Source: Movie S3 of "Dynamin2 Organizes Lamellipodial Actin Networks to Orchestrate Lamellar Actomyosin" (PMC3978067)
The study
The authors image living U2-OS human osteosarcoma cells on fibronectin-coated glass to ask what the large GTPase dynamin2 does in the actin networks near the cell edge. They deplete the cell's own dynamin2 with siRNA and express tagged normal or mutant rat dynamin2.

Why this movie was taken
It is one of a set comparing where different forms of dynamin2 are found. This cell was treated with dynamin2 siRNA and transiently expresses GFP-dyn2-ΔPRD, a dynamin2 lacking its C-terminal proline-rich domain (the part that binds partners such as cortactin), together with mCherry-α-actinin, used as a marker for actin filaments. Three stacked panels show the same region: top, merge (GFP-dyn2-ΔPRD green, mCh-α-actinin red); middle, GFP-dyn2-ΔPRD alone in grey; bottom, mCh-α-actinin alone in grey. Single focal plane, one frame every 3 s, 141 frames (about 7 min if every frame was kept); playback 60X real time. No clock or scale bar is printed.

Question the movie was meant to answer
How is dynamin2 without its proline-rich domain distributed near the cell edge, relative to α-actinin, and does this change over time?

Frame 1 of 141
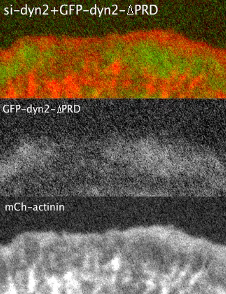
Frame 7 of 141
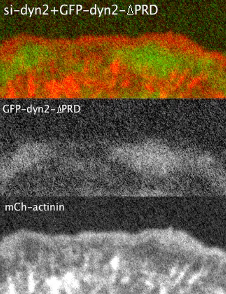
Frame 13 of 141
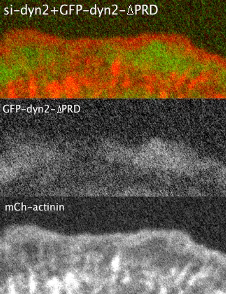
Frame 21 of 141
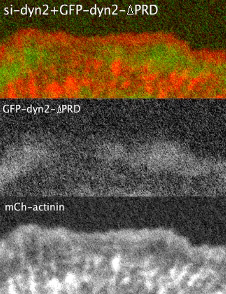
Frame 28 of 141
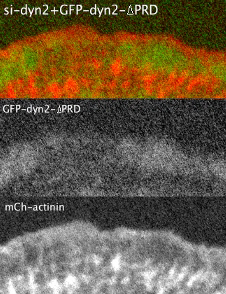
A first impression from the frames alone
Dyn2-ΔPRD grows steadily inside the lamella while the peripheral patch fades. Seen in frames: at the start only a small faint dyn2-ΔPRD band touches the inner border of the region. It is wider and clearer around frames 53-65, and broad and among the brightest dyn2-ΔPRD signal by 105-133, while the right-hand peripheral patch dims. An α-actinin-poor gap opens between the streak groups in the same part of the lamella. This slow trend is almost absent from the notes, and opposite changes in two places cannot be uniform bleaching. Inference: thicker inner cytoplasm may be spreading forward, streak separation may open space for it, or dyn2-ΔPRD may be binding inner membranes.

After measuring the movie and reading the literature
Diffuse dynamin spreads from inside as patches fade
In one cell, a diffuse mutant dynamin brightened and spread forward by about a micrometre at the inner border of the view while patches near the edge dimmed, probably because thicker inner cytoplasm spread forward, though neither thickness nor focus could be checked.

Two limits come first. This is one cell: no other movie shows the deltaPRD dynamin channel, and 0 of 4 cells with other dynamins shows the rise. And the tests that would settle the cause, a soluble volume marker, a z-stack and the uncropped field, do not exist here.

What is seen is sound. At the inner border, between two groups of alpha-actinin streaks, diffuse dyn2-deltaPRD rises 66% while the right patch near the edge falls 39% and the left patch also falls. Constant background and noise exclude rescaling, and opposite signs exclude bleaching alone. The early inner profile moved forward by 11 pixels, about 1.4 um, reproduces the late one. The rise is stepped, not steady, and it occurs along the whole inner border, in 7 of 7 column groups, strongest in the gap.

Two parts of the first description weaken. Some of the actinin loss is probably bleaching, since three of four control cells lose 13-20% in the same band, though a gap-specific loss remains. The streak groups do not visibly separate; streaks between them fade. Nor is it an exchange: the patch loses most before the gap rises, and their fast fluctuations agree in sign.

The best reading is that thicker inner cytoplasm spread forward while peripheral pockets shrank on their own. The protein avoids actinin-rich places in all seven time blocks, and the fixed deltaPRD cell is diffuse and off endocytic coats. I first thought the haze simply followed the advancing edge. That survives only at x 80-110; elsewhere the signal also rises at fixed distance from the edge, or where the edge stood still or retreated, and detrended traces are unrelated. The driver of the spread is therefore unknown.

Slow focus drift is the serious rival. Streaks stay sharp, but a simulated half-pixel blur would barely show, and the cell edge does soften somewhat. Lateral drift would act in the opposite direction.

The paper mentions transient enrichment behind the edge in this construct and attributes it to cytoplasmic volume; Fig 2A shows the inner band in one frame without comment. What remains new is a slow inner rise in one cell, within an explanation the authors already offered. Forward advance of inner zones is known, and modelling warns against reading such changes as carried flow. Low interest.

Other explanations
1. Slow axial focus drift into thicker cytoplasm (about 28%). For: inner GFP rises in all 7 column groups while inner actinin falls; actinin edge width grows 3.1 to 3.9 px, peak 4.9. Against: fine streak contrast does not fall (right 0.081 to 0.087, left 0.066 to 0.073); mid-lamella GFP hardly changes (29.7 to 33.1); Definite Focus was used. The sharpness test is weak: a simulated 0.5 px blur changes streak SD only 26.1 to 25.3 and 0.8 px to 24.0. Not excluded.
2. Local loss of alpha-actinin bundles opening accessible cytoplasm (about 14%). For: gap-specific relative actinin loss, inner rho -0.61. Against: bleaching accounts for part; patch GFP falls 39% with patch actinin nearly unchanged, 77 to 72.
3. Binding to inner membranes or endocytic sites (about 4%). Against: smooth haze in averages, off AP2 spots in the fixed cell. The live texture test was uninformative.
4. Lateral stage drift (about 2%). Streaks move inward 0.3-0.8 px per 10 frames, opposite to the haze. These streaks also flow, so a small stage drift is not separately measured.
5. Transfer from patch to gap (about 2%). The patch falls 87 to 69 in frames 1-40 while the gap is flat, 49-46; detrended traces are positively correlated, 0.58.
6. Bleaching or display scaling alone: excluded by opposite signs and constant background.

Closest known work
Nearest: PMC3978067 (source, opened, passages): same cell and construct, transient enrichment behind the edge ascribed to volume. Left as new: only the slow inner rise and about 1.2-1.4 um forward spread in one cell.
PMC2535565 (opened, passages): the lamellum boundary advances forward as adhesions form in spreading cells; same forward advance of an inner zone, but of actin flow, not a soluble protein.
PMC2855347 (opened, passages): model of actin transport in the lamella with cytosol moving forward while the network flows rearward, and argues diffusion overwhelms such advection; same opposition of cytosol and network, but fast and theoretical. It cautions against reading a minutes-long rise as carried flow.
PMC4650671: search listing only, not opened. Six searches returned no report of this inner rise.

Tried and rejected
Display rescaling, saturation. Lateral drift: wrong direction. Streak groups moving apart: not seen. Patch-to-gap transfer: wrong timing. General edge-following: my first reading, cut back after the column-by-column edge-frame test and the detrended null. Spot texture: uninformative because the border gradient contaminates it. Focus: sharpness test insensitive to small blur, so left open. Movie S8: no dynamin channel.

